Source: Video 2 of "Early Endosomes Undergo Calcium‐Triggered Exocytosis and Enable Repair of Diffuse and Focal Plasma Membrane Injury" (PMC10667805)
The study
The authors injure the plasma membrane of cultured C2C12 mouse myoblasts, either with a pore-forming toxin (many tiny holes) or with a laser (one local wound), and follow membrane trafficking in living cells.

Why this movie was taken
It tests the effect of calcium alone, without a wound. A cell expressing Rab5-GFP, a marker of early endosomes, is treated with 10 µM ionomycin, a calcium ionophore that raises cytosolic calcium, in medium with 6 mM calcium. Single grey-scale panel, labelled "Rab5 (early endosomes)"; bright means GFP signal. Imaging is TIRF at the membrane-coverslip interface (488 nm excitation, penetration depth 150 nm), so only GFP close to the coverslip is lit, and more strongly the closer it is. Stated acquisition is 5 Hz for 2 min; the printed clock runs from about 38 s to 97 s in the usable frames. The moment of ionomycin addition is not marked on the two frames seen. Scale bar 5 µm.

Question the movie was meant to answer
When cytosolic calcium is raised without injury, do Rab5-GFP-labelled endosomes near the coverslip change in number, brightness or position, and if so when and where?

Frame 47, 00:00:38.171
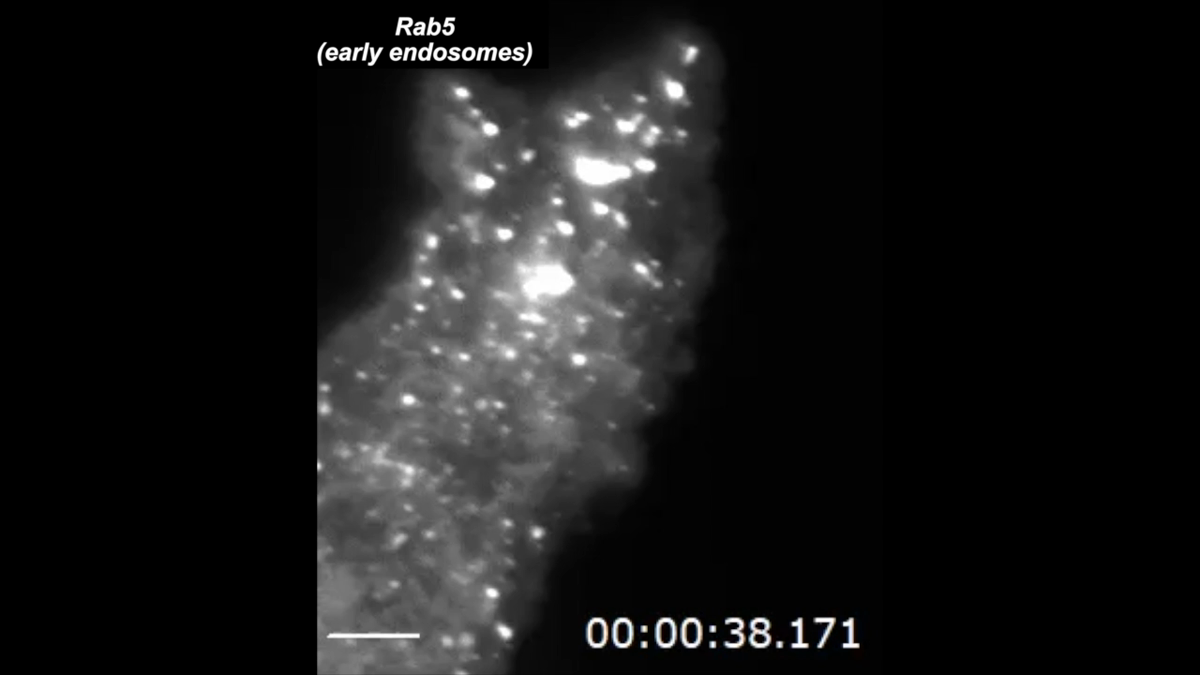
Early endosomes are the first sorting station for membrane this C2C12 myoblast takes in. Rab5, when GTP-loaded, sits on their cytosolic face and recruits tethers and lipid kinases that let incoming vesicles fuse with them and with one another; inactive Rab5 returns to the cytosol. TIRF lights only the ventral layer, so a spot reports Rab5-GFP on an endosome lying within a few hundred nanometres of the coverslip-facing membrane. In injured cells, calcium entering through the wound is the known trigger for repair. Ionomycin in 6 mM calcium should supply that trigger without a hole, testing whether calcium alone makes endosomes approach the membrane, leave it, fuse with one another, fuse with the plasma membrane, or lose Rab5.

At 38 s the cell holds many separate Rab5 endosomes along its ventral surface, brightest in the two-lobed end and smaller and dimmer through the broader body. Two bodies about 2–3 µm long are probably tight clusters or enlarged, fused endosomes, which Rab5 overexpression can promote; their saturated signal hides any substructure. The dim haze reaching the cell margin probably combines cytosolic Rab5-GFP with out-of-focus endosomes. The movie's opening card reads "20-seconds post ionomycin addition", so this first frame is probably about 20 s into treatment. It is a reference for what follows, not a resting cell.

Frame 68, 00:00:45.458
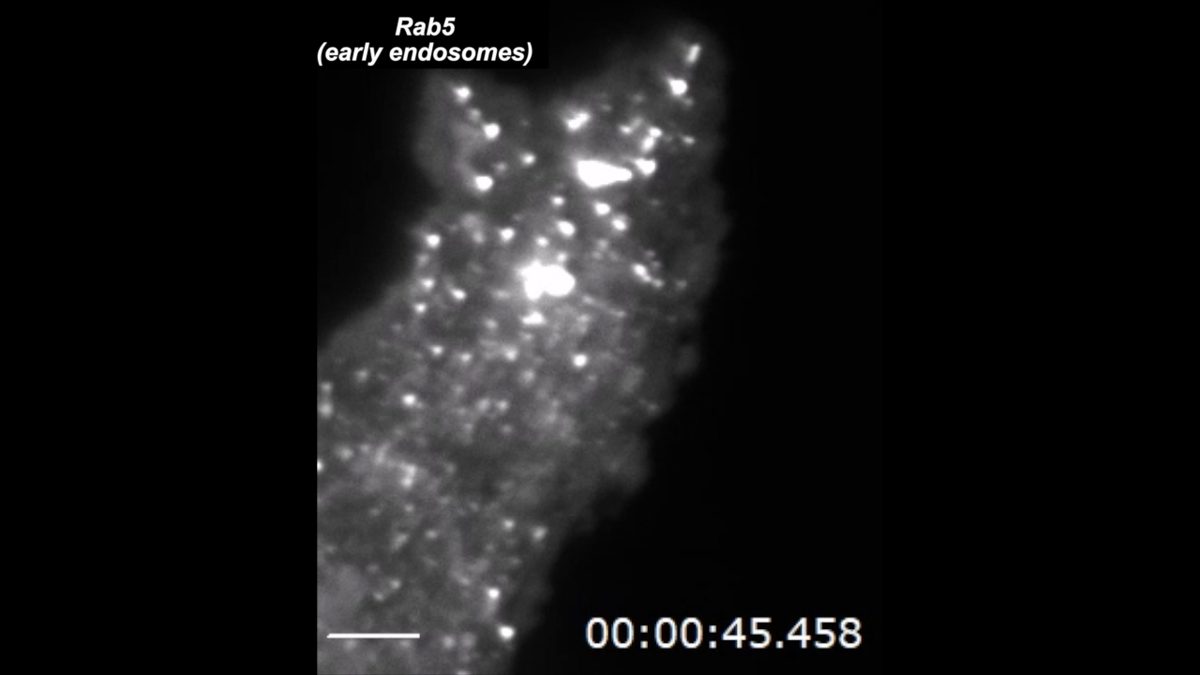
The endosome population is largely holding its place: over 7 s most Rab5 endosomes stay where they were, and the number of bright ones hardly drops (about 85 to 80), so the cell shows no wholesale movement toward or away from the ventral membrane and no general loss of Rab5. Tethering to cytoskeleton or crowding near the membrane probably keeps them there.

Remodelling is local. In the larger lobe, one bright elongated endosome persists until about 43 s, then dims and breaks into weaker spots by 45 s, while a compact neighbour brightens. Fission, movement out of the TIRF layer, Rab5 release, fusion with the plasma membrane or transfer to the neighbour could each explain this. The central large body now shows a notch between two lobes, modestly favouring clustered endosomes over one fused compartment. A faint thin strand beside it persists from about 39 s, probably a recycling tubule or a row of small endosomes.

Such changes fit ordinary endosome dynamics. If the clip starts about 20 s after ionomycin, no population-wide response shows in these next seconds, although calcium may already be raised.

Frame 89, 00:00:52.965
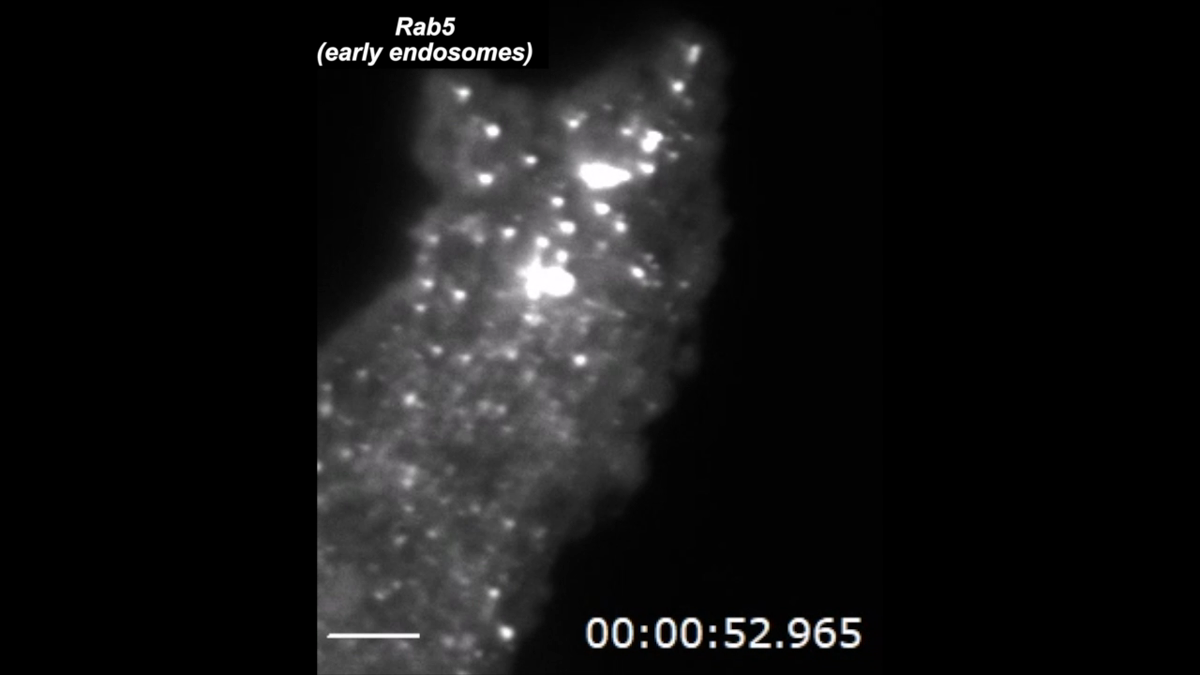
The cell still remodels its endosomes one by one, but by 53 s several have lost Rab5 signal while a few have gained it, and the number of bright endosomes has slipped from about 80 to 70. In the larger lobe, two neighbouring endosomes first dim into a faint elongated pair, then brighten and draw together from about 50 s, forming a compact cluster by 53 s. Docking, with or without fusion, is the likely reading, since Rab5 effectors tether endosomes to one another; TIRF cannot tell this from both moving closer to the membrane. Two endosomes just above the large central body also brighten.

Elsewhere, a two-part endosome shrinks to a smaller spot by about 48 s, and others at the cell's left margin and below the central body fade near the end. One at the left margin loses about half its peak between 51 and 53 s without moving sideways, widening or brightening its surroundings, which is too fast and too local for bleaching. Inward movement, Rab5 release or fusion with the plasma membrane could each remove it. Most neighbours hold position, arguing against a cell-wide shift. The thin strand persists, favouring a stable tubule or aligned endosomes. Individual losses have begun, but nothing here ties them to calcium.

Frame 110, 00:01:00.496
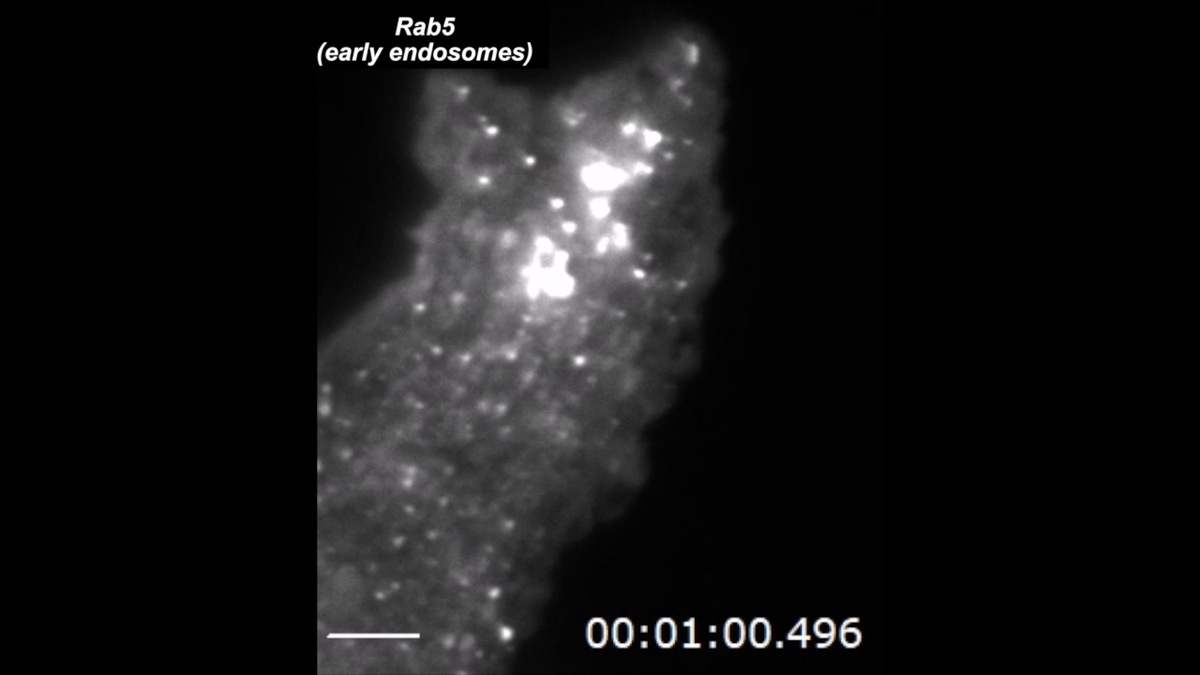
The cell now loses scattered endosomes in earnest while a group around the two large bodies gains Rab5 signal, starting at about 56 s. About a fifth of the endosomes that could be followed from the start fall below 40% of their starting signal in this interval, mostly without sideways travel, each fading over a few seconds. Some at the left margin blur as they fade, which favours inward movement, though spreading of Rab5 in the membrane after fusion could look similar. Others simply dim. Spots in the broader body change little on average, which argues against bleaching as the main cause.

Meanwhile, the endosome below the upper large body swells in apparent size, a neighbouring faint pair brightens strongly by 59 s, and the two endosomes above the central body join it in a ring-like cluster. These endosomes barely shift sideways, and the haze around the upper body brightens too, so they are probably moving down toward the ventral membrane, or that membrane is settling closer to the coverslip. Rab5 recruitment or fusion could add to the gain. Rising calcium could drive both losses and gains through exocytosis, endosome transport or actomyosin contraction. The delay, probably 35–40 s after ionomycin, is compatible with that but does not prove it.

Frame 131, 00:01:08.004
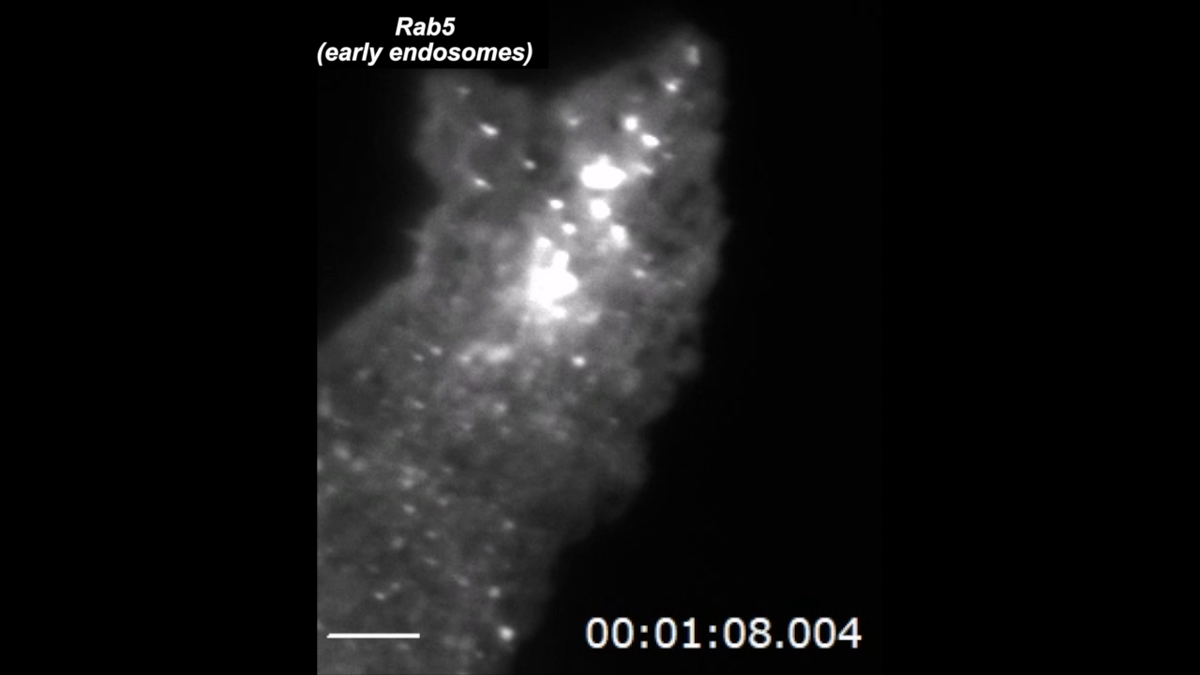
The cell is losing scattered ventral endosomes at its fastest rate while Rab5 signal gathers around the central body: about a fifth of the endosomes followed from the start fall below 40% of their starting signal in these 7 s. From about 63 s a diffuse glow grows below and beside that body, and by 64–66 s elongated endosomes emerge within it; a row of faint spots farther into the broader body becomes a brighter, elongated patch. Glow preceding sharper structures suggests that deeper endosomes are descending toward the ventral membrane. Clustering, or that membrane settling closer to the coverslip, could contribute. The central body's left arm dissolves into this glow by 64 s, then the area brightens again by 68 s, so the cluster is rearranging rather than simply fusing.

Haze also rises by about a third in the endosome-poor margin to the right of the two large bodies, with no visible spots arriving there. Rab5-GFP released into the cytosol, spread in the plasma membrane after endosome fusion, or that margin settling closer could each explain it. The left lobe's edge and the lower margin show no such rise, so the effect is regional. These gains show that bleaching cannot explain the whole pattern. Inward movement, Rab5 release and plasma-membrane fusion all remain possible for the lost endosomes; calcium-driven redistribution is plausible.

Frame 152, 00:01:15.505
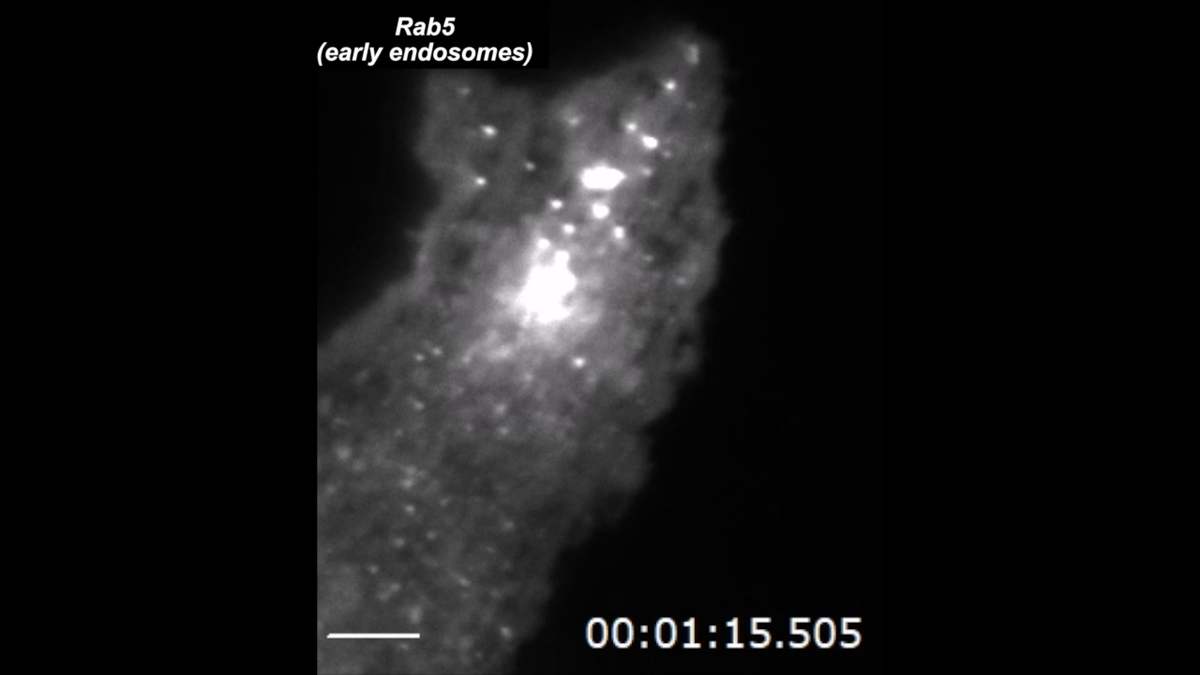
The cell keeps building Rab5 signal at the central body while the endosomes just above it stop gaining. From about 70–71 s the body broadens toward its left and lower sides, its brightest area growing from about 5.4 to 7.2 µm² by 75 s, and the surrounding glow spreads. No stream of bright endosomes travels in from the margins, so the added signal more likely comes from deeper endosomes descending than from lateral recruitment. Saturation prevents me from telling crowding from fusion.

Around the upper body, haze and a side extension fade, and the lower endosome of the pair beneath it shrinks. These opposite trends argue against the whole membrane settling closer to the coverslip, though local settling remains possible. Haze in the endosome-poor right margin stays high.

In the broader body, one endosome swells and brightens at about 70–71.5 s, then fades to a dim spot by 73 s, while another appears about 1.5 µm away from about 71 s. The swelling could be a second endosome arriving, an approach to the membrane, or Rab5 spreading as the endosome fuses with it. Bright endosomes at the right and lower margins fade. The elongated patch loses definition by 70 s and merges into diffuse glow. Still-sharp neighbours argue against focus drift. Calcium-driven clustering or exocytosis is plausible but unproven.

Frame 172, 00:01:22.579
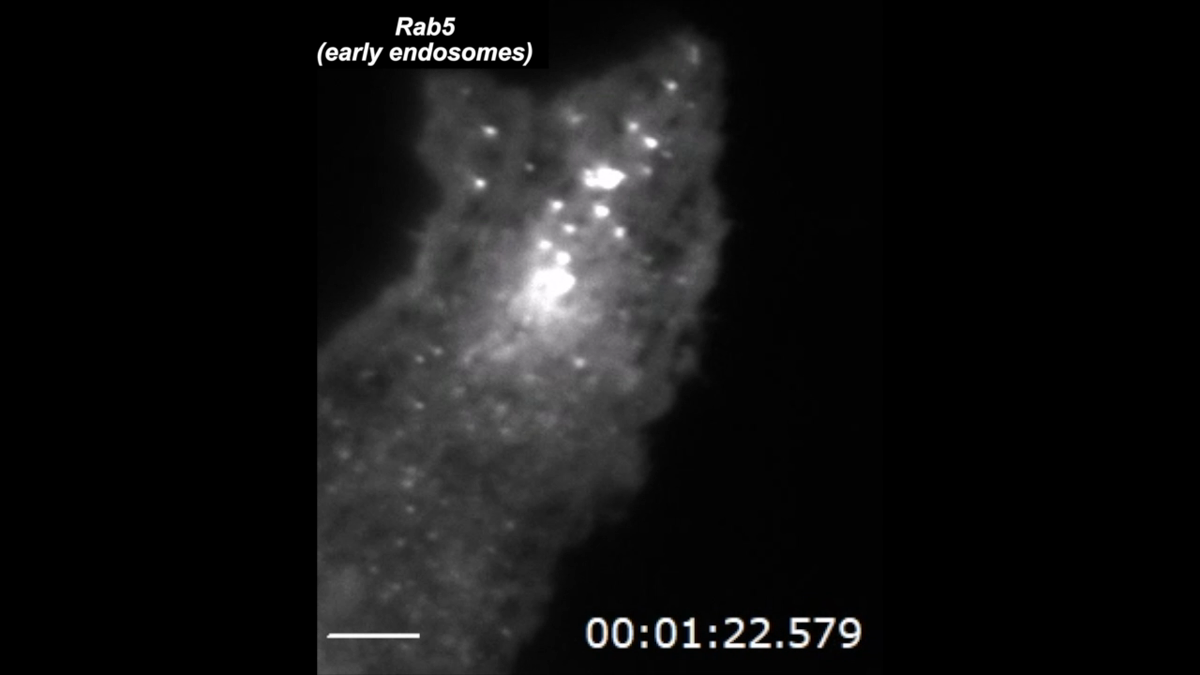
The cell is now undoing much of the build-up at its central body, so the Rab5 gain of the previous seconds was transient: its brightest area falls from about 7 to 3 µm². The lower and left parts hold until about 78 s, then soften into diffuse glow, leaving a compact upper core by 83 s. No bright endosomes leave sideways, so this material probably moved up out of the ventral layer, released Rab5 or fused with the plasma membrane. Two endosomes at the top of the core separate from it as the surrounding glow falls. They were probably close neighbours, not fused with it.

In the broader body, one endosome flares: its signal more than doubles by about 77.6 s and spreads into a cloud over 1 µm across, then is back near its starting level by about 81.5 s. A local visit toward the membrane fits, and so does spreading of Rab5 during fusion with it; Rab5-GFP cannot separate them.

The upper body loses signal at its left end from about 80 s, revealing a notch and small lobes, which favours a cluster over one fused compartment. The small endosomes between the two bodies stay in place, one dimming briefly at about 81 s. In the left lobe, the lower endosome brightens from about 79 s. Bleaching may add to the fading in the broader body, but it cannot explain a local gain or so local a central loss. If calcium drove the build-up, its effect here was not sustained.

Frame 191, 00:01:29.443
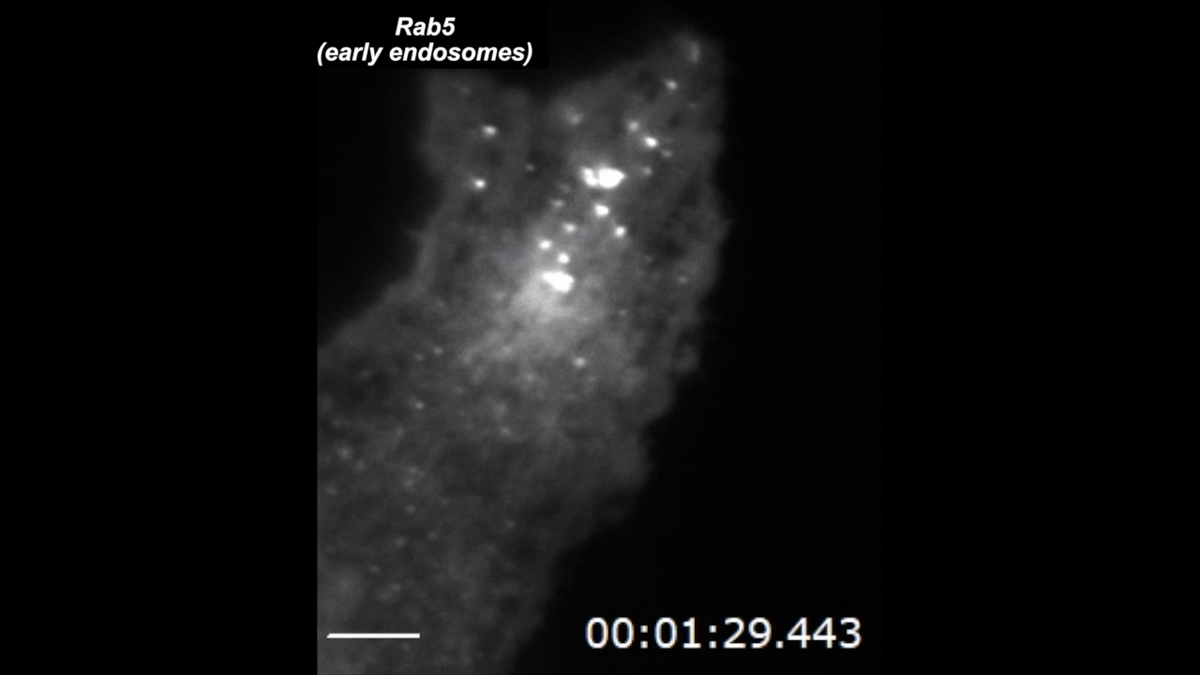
The cell keeps clearing Rab5 signal from its central cluster, now more slowly, and one nearby endosome abruptly comes apart. That endosome, at the left of the group between the two large bodies, becomes slightly elongated at about 83.3–83.7 s, and from 84.0 s two faint spots lie about 0.5 µm apart in its place and stay there. Fission or the separation of two docked endosomes fits. Both products look dimmer than the original, so some membrane probably also moved deeper, fused with the plasma membrane or released Rab5. Bleaching would not split a spot within a second while its neighbours hold position.

The central body loses its lower left part by about 86 s, leaving a small, sharp core over a slowly fading haze, consistent with deeper endosomes withdrawing around a few that remain near the membrane. The notch in the upper body sharpens, further supporting a cluster. Haze now falls in the lobes, the broader body and the right margin alike, so bleaching, or loss of Rab5 from the whole ventral layer, may contribute to the gradual dimming. If the opening card dates the start of the clip, this clearance comes more than a minute after ionomycin, but nothing here shows that calcium caused it.

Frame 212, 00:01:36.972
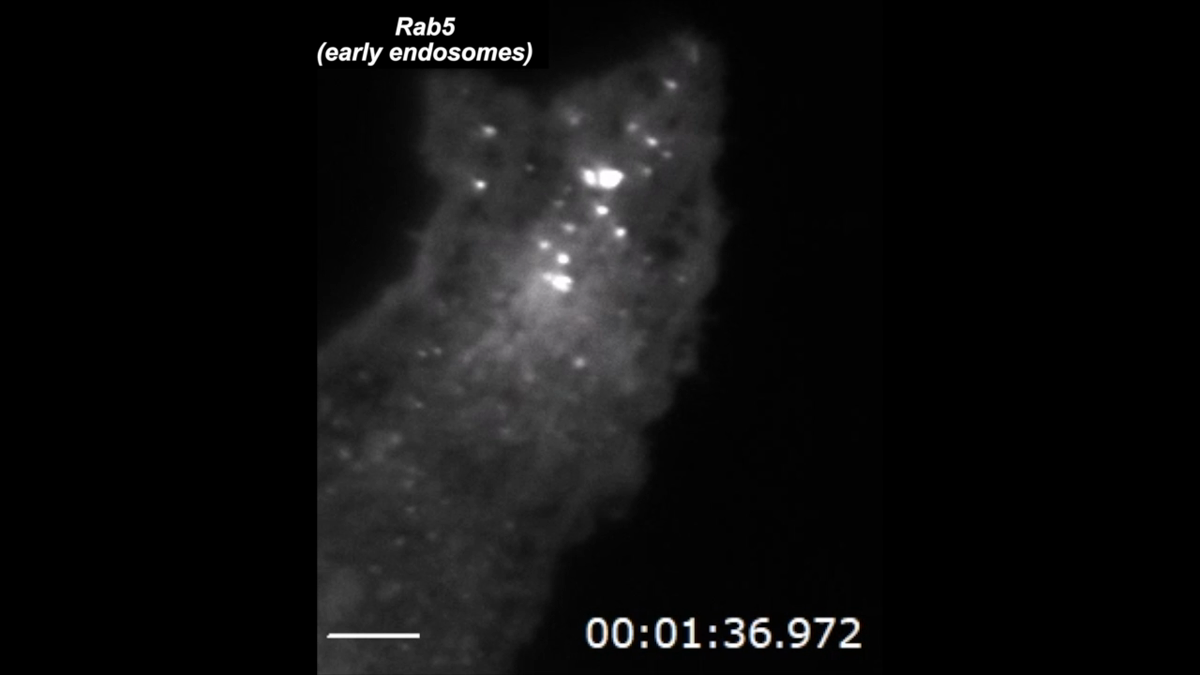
The cell has settled into a slow phase: Rab5 signal keeps draining from its central cluster, while most remaining endosomes hold their places. The core shrinks gradually, and by 94–97 s its left side has dimmed into a small side spot beside the brighter part. In the upper body, the notch between the left lobe and the main mass deepens. Both changes support clusters of closely packed endosomes, though falling saturation could also reveal substructure that was already there.

The haze below the core fades without releasing bright endosomes sideways, and haze elsewhere falls too, so some bleaching is likely alongside inward movement or Rab5 release. The loss is still not uniform: the endosome just above the core stays bright while its left neighbour dims, and the lower endosome in the left lobe holds or slightly gains signal.

Across the movie, the main change is the loss of scattered ventral endosomes: of 114 that could be followed from 38 s, about 96 fell below 40% of their starting signal, fastest at 53–68 s. A local Rab5 build-up from about 56 to 78 s accompanied it and then cleared. The timing is compatible with a delayed response to ionomycin, but without frames before its addition, an untreated cell or a marker of membrane fusion, I cannot prove that calcium caused the loss or say where the endosomes went.

